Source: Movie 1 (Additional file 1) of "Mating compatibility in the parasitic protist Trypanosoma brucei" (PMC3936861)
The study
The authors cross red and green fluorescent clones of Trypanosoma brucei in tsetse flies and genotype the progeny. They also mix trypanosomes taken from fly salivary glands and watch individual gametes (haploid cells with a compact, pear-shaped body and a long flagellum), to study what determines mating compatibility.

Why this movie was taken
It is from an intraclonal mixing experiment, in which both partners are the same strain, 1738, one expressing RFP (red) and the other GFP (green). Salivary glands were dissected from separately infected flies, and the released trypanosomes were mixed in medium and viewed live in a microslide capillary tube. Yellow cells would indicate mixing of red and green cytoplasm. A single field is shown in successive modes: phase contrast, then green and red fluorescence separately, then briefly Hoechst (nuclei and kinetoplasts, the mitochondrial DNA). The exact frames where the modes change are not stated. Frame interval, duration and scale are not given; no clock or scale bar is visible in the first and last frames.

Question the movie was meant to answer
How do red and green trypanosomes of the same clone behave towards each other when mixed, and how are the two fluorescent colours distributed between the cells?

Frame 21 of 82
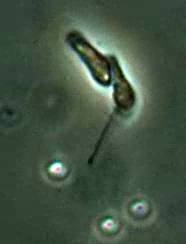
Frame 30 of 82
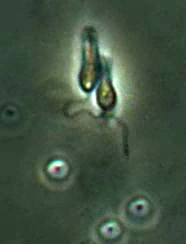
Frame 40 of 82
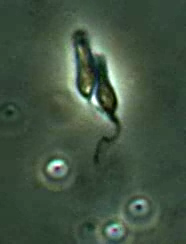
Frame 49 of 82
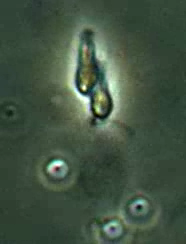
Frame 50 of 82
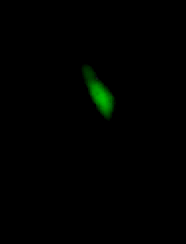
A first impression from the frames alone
The slack loop and the free filament appear to trade length, as if a flagellum slides past a junction. When a large loop spans the two rounded ends (frames 27-31), the free filament beyond the lower cell is short. When the loop shrinks (34-36), the free filament is longer. By frame 40 only a straight strand joins the upper cell to the base of a long S-shaped filament. Flagella do not grow or shrink this much over such short stretches of one sequence, so one inference is that the upper cell's flagellum is held at a contact near the lower cell's flagellar base and slides through it. That would be a movable, not fixed, flagellar attachment. Filament moving in and out of focus is the main alternative.

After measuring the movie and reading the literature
Flagellar sliding between trypanosome gametes not shown
In one filmed pair of trypanosome gametes a loop between the cells shrinks while a loose filament looks longer, but the two lengths do not balance and part of the change looks like tilting, so sliding is neither shown nor ruled out.

When trypanosome gametes meet they hold on with their flagella. The first reader saw a slack loop between two such cells shrink as a free filament lengthened, and proposed that one flagellum slides through a movable grip. The decisive tests, a 3D path and a mark followed through the junction, cannot be run on this single unlabelled pair. What follows concerns one event in one movie.

The structures are real. A strand leaves the upper cell's rounded end, bows out and returns to a dark knot at the lower cell's rounded end; a filament lies beyond. The loop measures 72-91 pixels in frames 27-32, then survives only as open-ended fragments of 28-64 pixels. The visible filament goes from 12-23 pixels (frames 26-29) to 34-42 (frames 30-32), 60 (frame 36) and about 65 (frames 40-45).

A balanced trade is not there. Over 11 frames loop and filament are not significantly anticorrelated, their frame-to-frame changes are unrelated, and their total wanders from 74 to 134 pixels. In the six frames with a traceable loop the sign is positive. Between frames 32 and 33 the loop loses 39 pixels and the filament gains 3. In frames 3-11 there is little or no loop and the filament is short as well, though focus differs there. These are projected lengths, so they weaken sliding without excluding it.

Part of the lengthening looks like tilt. Through frames 32-36 a dark blob at the filament's tip shrinks from 71 to 43 pixels while length rises from 34 to 60, as expected of a rod swinging from end-on into view. Stage focus was steady then. But this covers five frames. Across all 30 measured frames tip size and length are unrelated; in frames 26-31 the sign is wrong; and only 2 of 15 short-filament frames carry a large blob. For frames 26-29 the better account is that the bright halo hides the filament's first part, with refocusing in frames 25-28. Frames 30-31 remain unexplained.

One feature favours a moving contact. In frames 45-49 an apparently straight strand of about 30 pixels joins the upper cell to the knot, where a 77-91 pixel loop spanned a similar gap in frames 29-31. The missing length is either out of plane or past the knot, by sliding, zipping or twisting.

The source paper describes this pair as intertwining long flagella; its Figure 6 shows only fixed cells. The group's earlier gamete paper says the same. Cultured trypanosomes can also fuse flagella. I put projection, focus and halo at about 0.6 and a movable contact by sliding or zippering at 0.2-0.35; the film does not decide.

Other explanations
1) Upper flagellum slides through a movable contact (about 0.17). For: loop to apparently taut strand over an unchanged end-to-knot distance; filament longer later. Against: no balanced total, f32-33 step, f3-11 both short (though at a different focus). Needed test, not runnable: follow a mark through the knot.
2) Zippering, unzippering or twisting of paired flagella moves the contact without sliding (about 0.18, may coexist with tilt). For: authors describe intertwining; two strands near the knot in f26-28. Against: no second distal strand in the f40-42 average; free filament darkness 190-235 (f34-45) overlaps the loop's 126-215 (f27-32), a check. Tight pairing below resolution not excluded.
3) Two separate flagella, no junction: part of the best explanation; contact at the knot is unresolved. Against: the late taut strand needs its remainder hidden.
4) Real growth or shortening (under 0.03): too slow by established knowledge; untested because the frame interval is unknown.
5) Stage refocusing or cuts (about 0.02 as sole cause): refocusing excluded for f28-49 only; cuts cannot be excluded.

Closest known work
Nearest opened: PMC3928991 (passages), same group: gametes intertwine very long anterior flagella, often drawing cell bodies close; clusters highly active and changing position. Same: pairing and intertwining. Left as new: only the untested idea of a movable contact. PMC6320599 (passages): restates intertwining. PMC4870996 (passages): flagellar membrane fusion in cultured trypanosomes, partial or full length, sometimes transient; different stage, argued not to be mating. PMC8113336 (passages): gamete morphology, nothing on contact. PMC4955137 (opened, search words not found). Not opened: PMC11796343 (flagellar fusion in the fly), PMC3679542 (Chlamydomonas flagellar surface motility).

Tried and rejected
Conserved loop-plus-filament total: fails. Loop/filament anticorrelation: not significant, positive sign in f27-32. Tilt as a general rule: tested on 30 frames and rejected; holds in f32-36 only. Integrated darkness to count flagella: inconclusive. Averaging f40-42 for a second distal strand: none. Stage focus: excluded for f28-49, not for f25-28. Fluorescence to assign flagella: only bodies visible. No micrometre scale available.

